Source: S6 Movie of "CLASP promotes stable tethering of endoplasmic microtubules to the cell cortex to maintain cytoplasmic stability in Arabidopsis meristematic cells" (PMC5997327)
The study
The authors image living Arabidopsis thaliana root tips to study endoplasmic microtubules (those running through the cytoplasm, as opposed to cortical ones lining the cell membrane), the microtubule-associated protein CLASP, and the organisation of cytoplasm and vacuoles.

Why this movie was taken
To view microtubules and vacuoles together in the same living cells. The root tip expresses the microtubule reporter UBQ::GFP-MBD (apparently orange) and is stained with 5 µM FM4-64 (apparently blue), a dye that follows the endocytic pathway from plasma membrane to vacuole membrane. The caption does not give genotype or colours; the related figure uses wild type. No drug treatment is mentioned. Single panel, Zeiss 880 Airyscan confocal, 63x water immersion. Yellow boxes mark regions chosen by the authors. The printed clock runs from 0 to 169.4 s over 30 frames, about 5.8 s apart (the caption says 5 s intervals, 150 s total). Black margins in the last frame suggest drift correction. Scale bar 5 µm.

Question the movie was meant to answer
How do microtubules and vacuoles behave relative to each other over time?

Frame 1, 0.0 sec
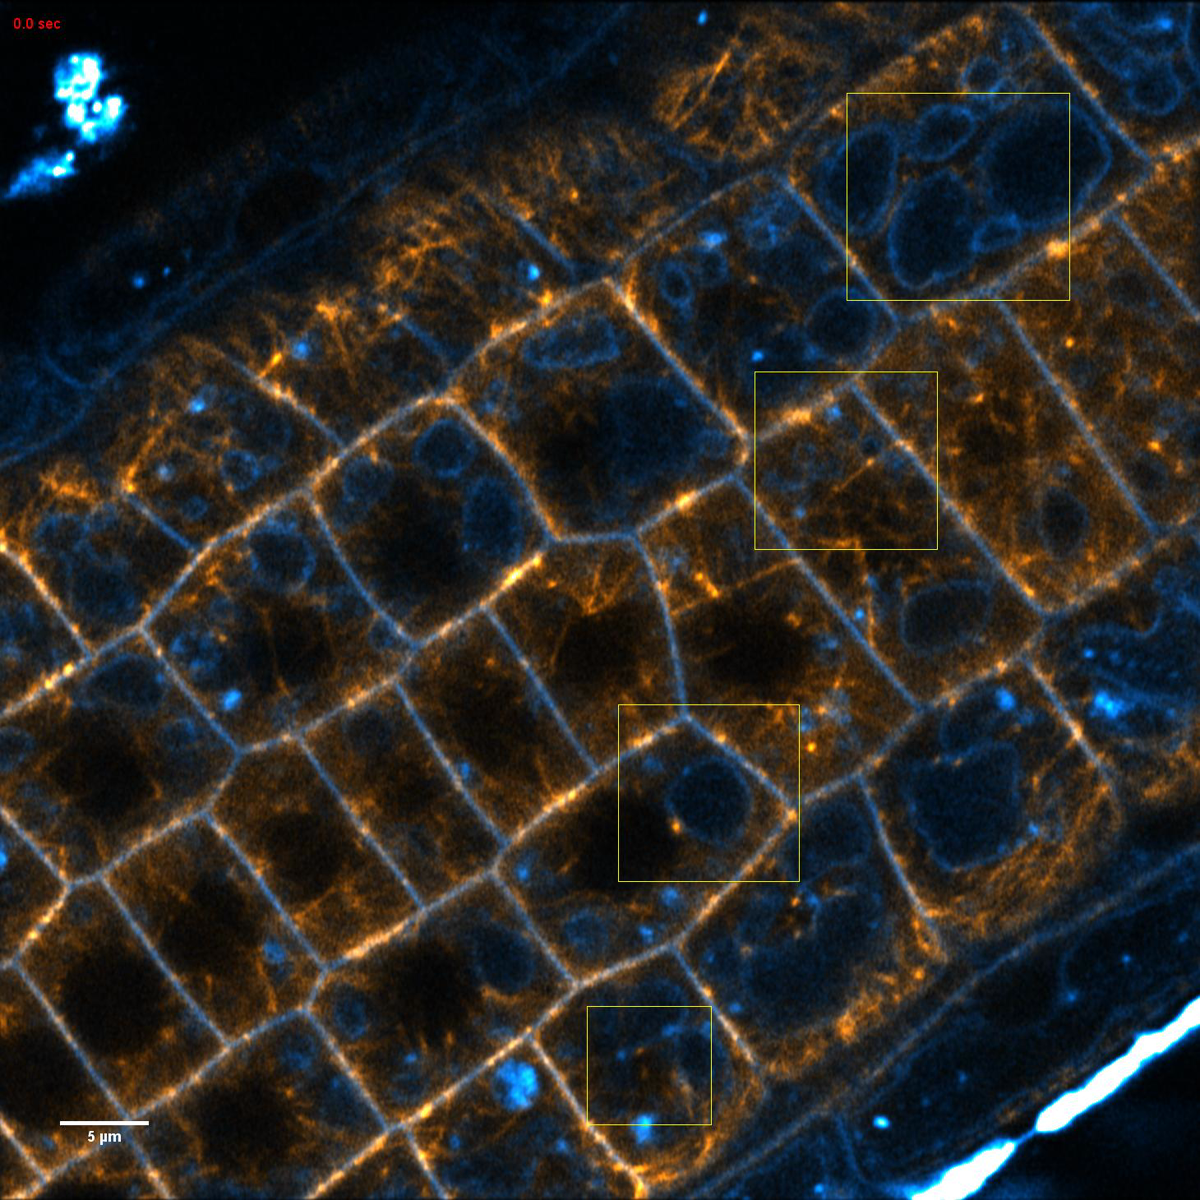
These are Arabidopsis root-tip cells, mostly short, stacked in files and rich in cytoplasm, as expected of a meristem. GFP-MBD binds along microtubules, while FM4-64 marks the plasma membrane and, after endocytosis, endosomes and the vacuole membrane (tonoplast). That dye already outlines vacuoles here means it has travelled the whole pathway.

The cells appear to be in interphase, as no clear spindle or phragmoplast stands out. GFP-MBD is concentrated along the side walls of the files and weaker on most cross-walls, which fits transverse cortical arrays cut edge-on; where the optical plane grazes outer cells, the cortical network appears face-on. Deeper in, fine filaments and a hazy reporter signal fill the cytoplasm around large areas lacking both markers, most of them probably nuclei. The haze may include unbound reporter and unresolved microtubules.

Vacuoles range from small, separate spheres to large, closely packed compartments, as in the uppermost boxed cell. Bright FM4-64 spots are probably endosomes or their clusters.

Endoplasmic microtubules share this crowded space with vacuoles. The time series can test whether they move together, make lasting contacts or deform one another; one frame shows only proximity. Actin, known to shape and move plant vacuoles, is unlabelled, so joint movement alone would not show that microtubules drive it.

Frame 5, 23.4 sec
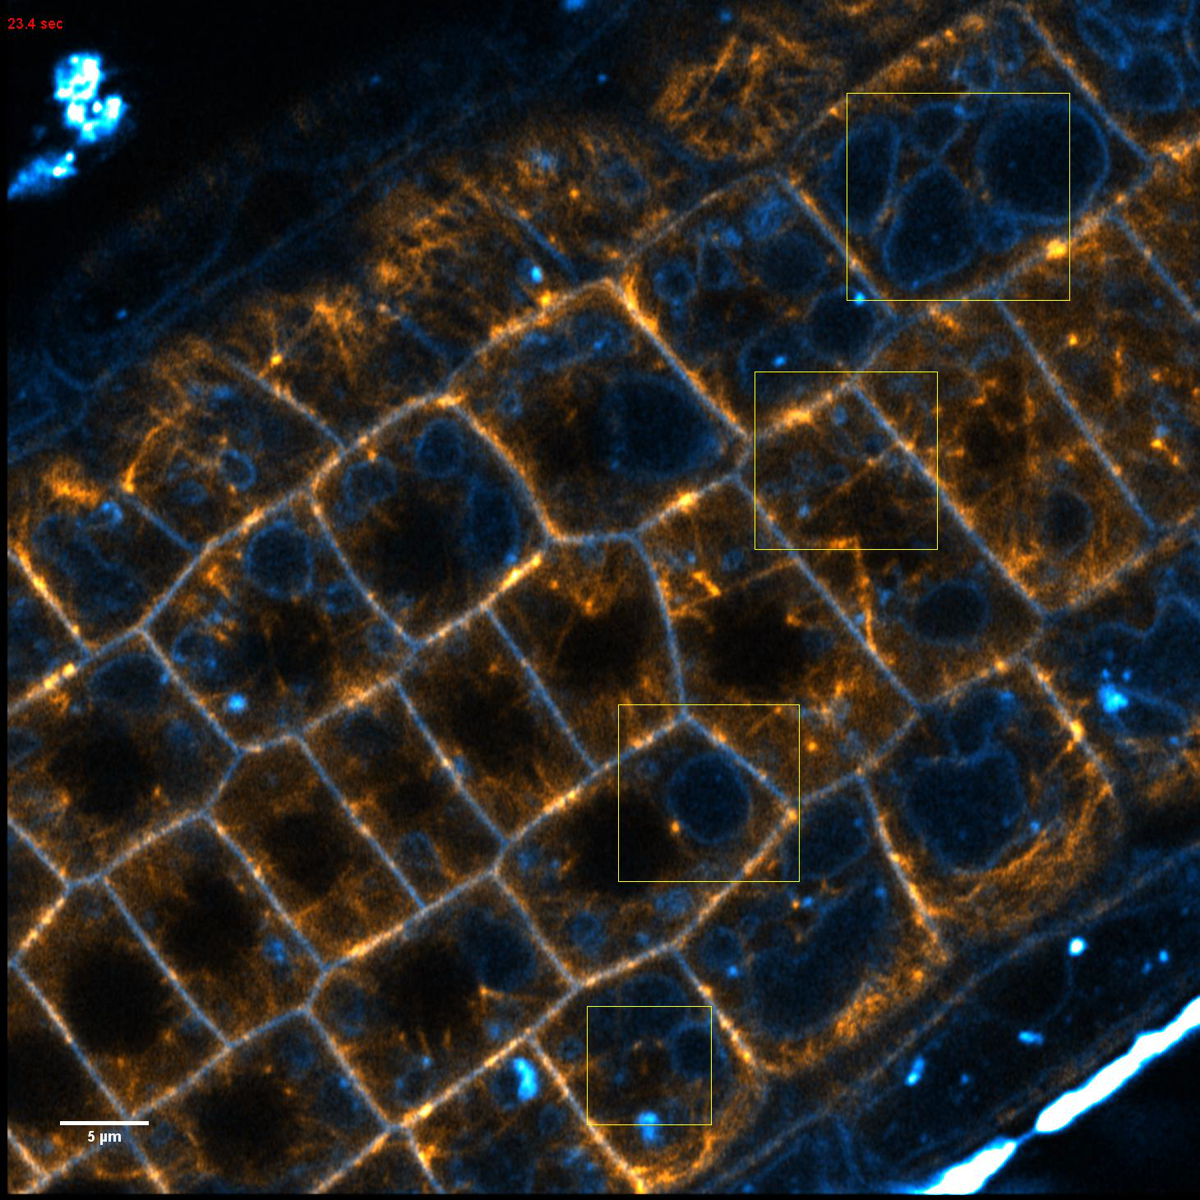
Vacuoles are rearranging within seconds, while the cell outlines and probable nuclei hold their places. In the uppermost boxed cell, the tonoplasts shift and press closer together. In the large outer cell, a lobed vacuole keeps its notch while the compartment above it changes shape and settles into it. No fusion is evident, and some apparent size changes could be vacuoles moving through the optical section.

Microtubule-vacuole relations vary. In the third box, a GFP-MBD spot stays beside a nearly stationary round vacuole throughout, consistent with lasting contact but not proof of a tether. Filaments in the second box also partly persist. Along the outer side of the lobed vacuole, curved filaments grow more distinct, through bundling, bending or a slight focus change.

In the peripheral cell outside, FM4-64 bodies change position from frame to frame, far faster than these vacuoles. In plant cells such motion is usually driven by actin and myosin, so that is probable here.

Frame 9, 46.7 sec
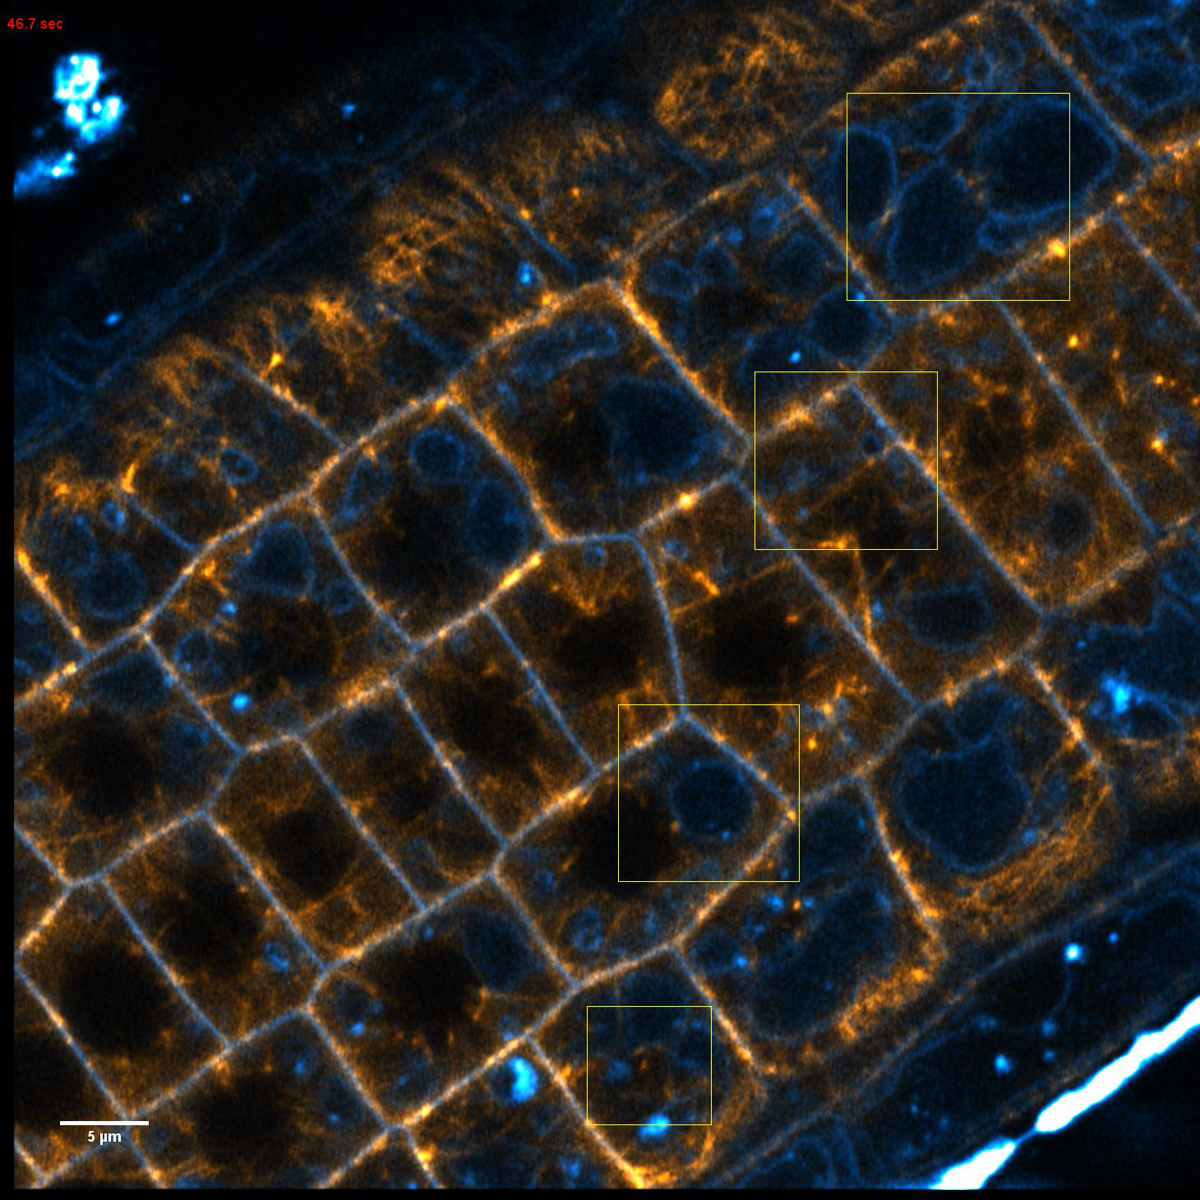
Vacuoles keep remodelling while parts of the microtubule array persist, so the two systems are not moving as one unit. In the uppermost boxed cell, the largest vacuole changes from rounded to more angular, tapering toward the cell corner, and GFP-MBD signal lies in the narrow cytoplasmic gaps between vacuoles. Such gaps would bring microtubules close to tonoplasts even without attachment. The round vacuole among the left-hand files also becomes angular, suggesting pliable tonoplasts pressed by their surroundings, though a shifting optical section could contribute.

In the large outer cell, the lobed vacuole keeps its notch, while the dominant curved bundle beside it gives way to several finer, roughly parallel filaments. These could be separating, turning over or entering focus.

In the third box, the GFP-MBD spot dims to about half its earlier brightness but keeps its place at the tonoplast, so proximity continues; microtubule loss or a slight focus change could explain the dimming. Many FM4-64 bodies in the peripheral cell continue relocating, but one bright body beside a membrane outline stays nearly in place, perhaps held there.

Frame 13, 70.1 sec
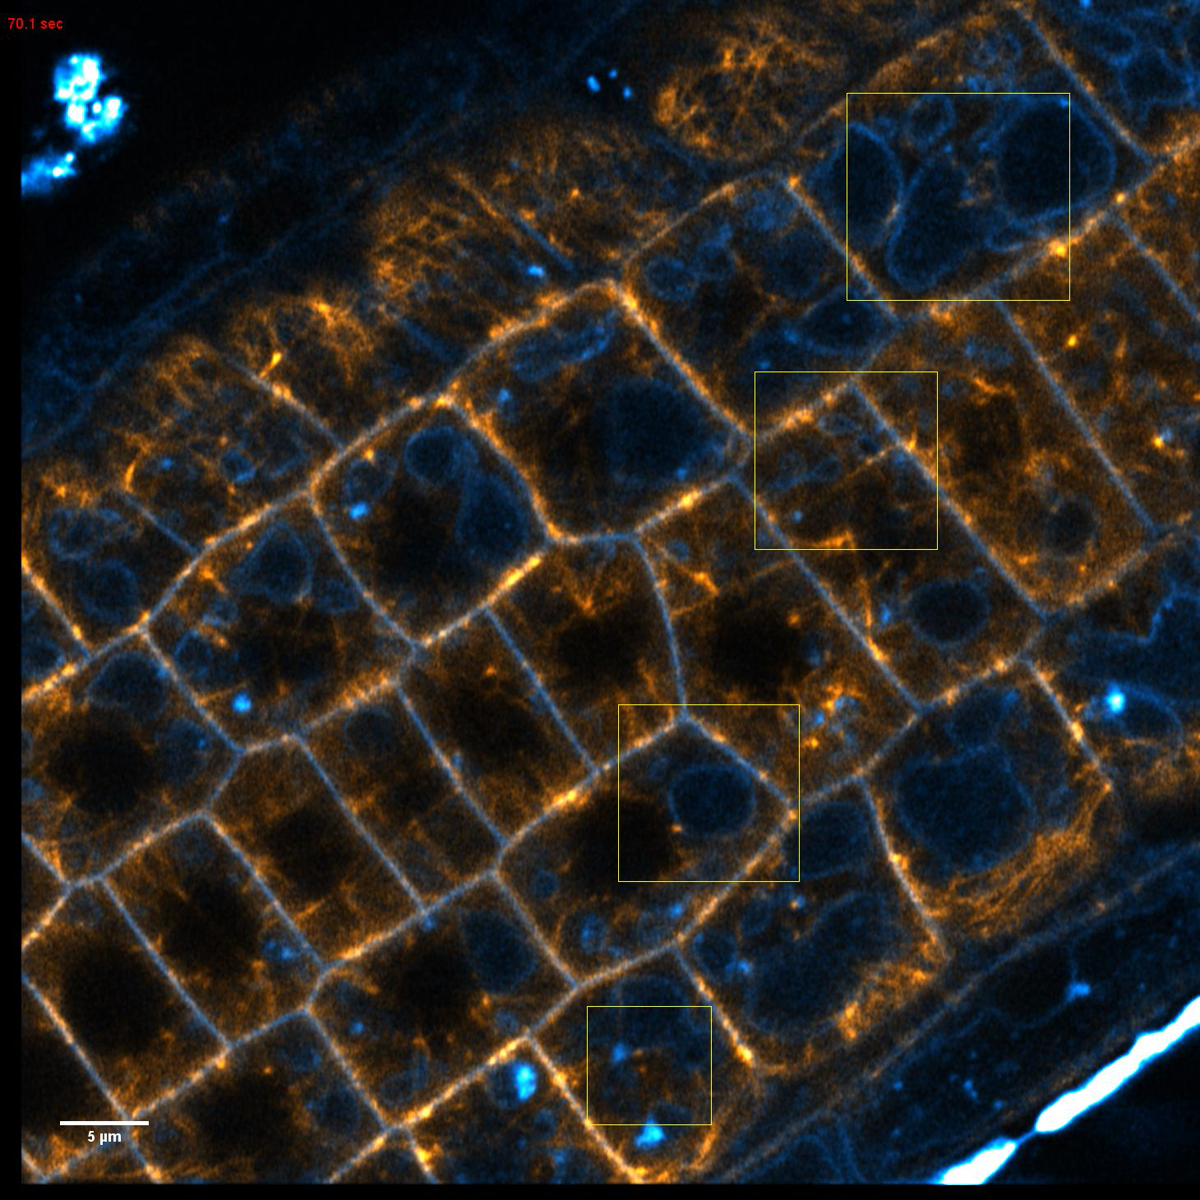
Vacuoles keep changing shape against a longer-lived microtubule background. In the large outer cell, the lobed vacuole's notch flattens as the vacuole turns squarish, then a shallower dent returns with a rounder outline. Such reversible deformation suggests changing local forces on a soft compartment, though movement through the optical section could add to it. The filaments along its outer side persist and appear to gather toward the side wall, without visibly following each vacuole contour.

Just inward of this cell, a flattened vacuole becomes rounder. In the uppermost boxed cell, the central vacuole grows elongated and bent, while a GFP-MBD streak persists between it and its left neighbour. Microtubules probably occupy this cytoplasmic channel, but whether they position the vacuoles or merely fit between them is unresolved.

In the lowest box, the tonoplast of a small round vacuole fades where it faces its larger neighbour. It could be merging or leaving the optical plane. In the third box, the GFP-MBD spot is still visible beside the round vacuole, extending their proximity.

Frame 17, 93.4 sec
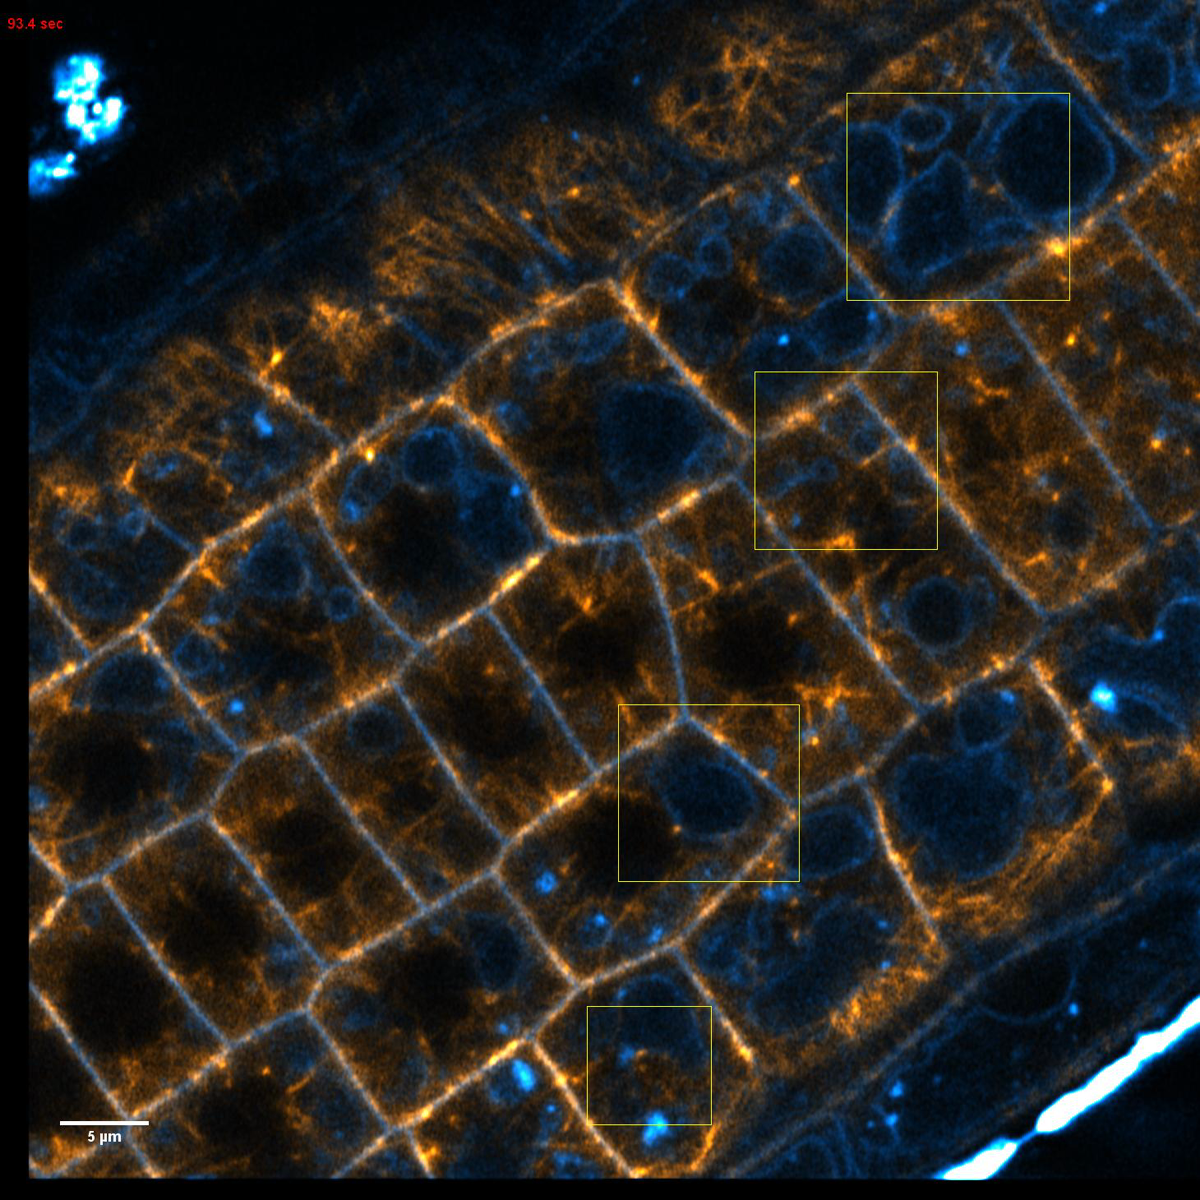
Vacuoles remain the quicker-changing partner, deforming while nearby microtubules hold position. In the third box, the vacuole stays nearly round until the last 6 s, then its profile abruptly widens by roughly a third into a tilted oval as its border on the inner side disappears. A hidden lobe entering the section or fusion with a neighbour could do this; one plane cannot decide. The GFP-MBD spot keeps its place at the tonoplast throughout, strengthening the case for lasting proximity without showing that it pulls on the membrane. In the uppermost box, the bent central vacuole becomes angular, with a pointed end between its neighbours, while the GFP-MBD streak along its left side persists. In the lowest box, no membrane is now visible between the large vacuole and the place the small round one held, another possible merger or focal shift.

In the large outer cell, the lobed vacuole regains its notch beneath a compartment that rounds up, and the filaments outside it become straighter toward the cell corner.

In the cell just inward of the third box, short GFP-MBD pieces give way to branching filaments several micrometres long. At typical plant growth rates of a few micrometres per minute, polymerisation alone is unlikely to explain this; filaments probably also moved or came into focus.

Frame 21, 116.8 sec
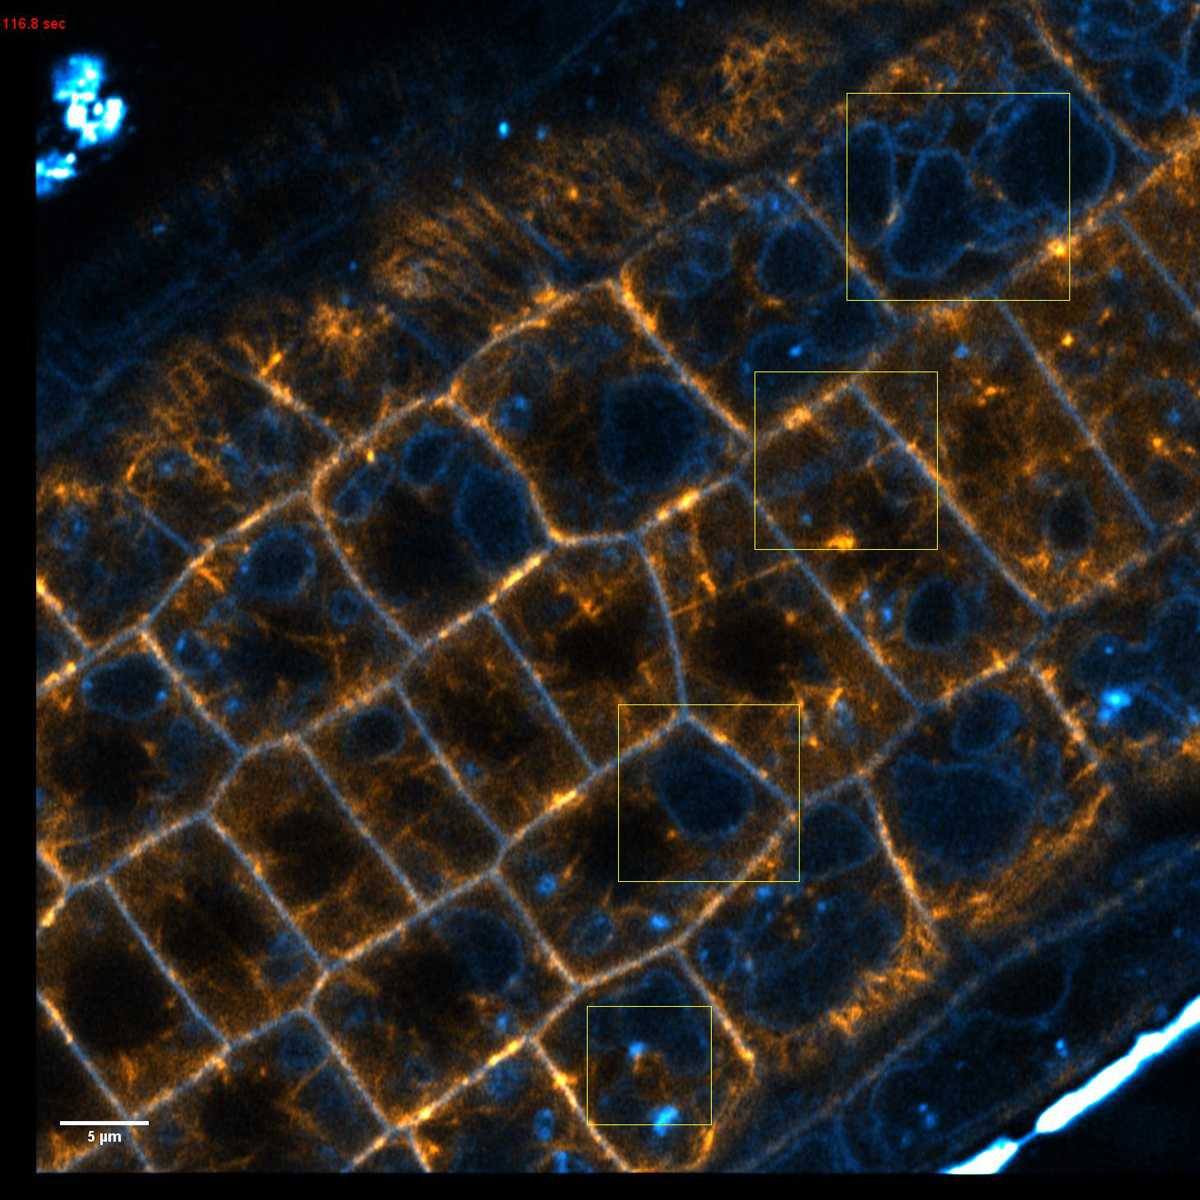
Vacuoles go on reshaping in different directions in neighbouring cells, which points to local forces more than one tissue-wide push. In the uppermost box, the central vacuole loses its pointed end and becomes elongated and rounded, while its left neighbour narrows. The GFP-MBD streak stays in the channel between them, so these microtubules outlast the contours they follow. Elsewhere, the large angular vacuole toward the opposite flank rounds up, while the round one below the second box narrows and becomes angular.

In the large outer cell, the lobed vacuole keeps its notch at first, then its upper edge flattens as the compartment above becomes a tilted oval. The outer filaments remain gathered and fairly straight throughout, so they do not track this deformation.

Not every microtubule lasts: in the second box, the straight filament present since the start shortens and fades, and a short one at an angle to it appears. In the lowest box, an FM4-64 body closes to within about 0.5 µm of a GFP-MBD spot at the vacuole edge and stays there, as a held endosome might.

The third box's GFP-MBD spot remains near its vacuole, and the branching filaments inward of it also last, though less extended. FM4-64 bodies in the peripheral cell still relocate between frames, probably on actin. Slow drift could alter some vacuole outlines, but not in such varied directions by sideways motion alone.

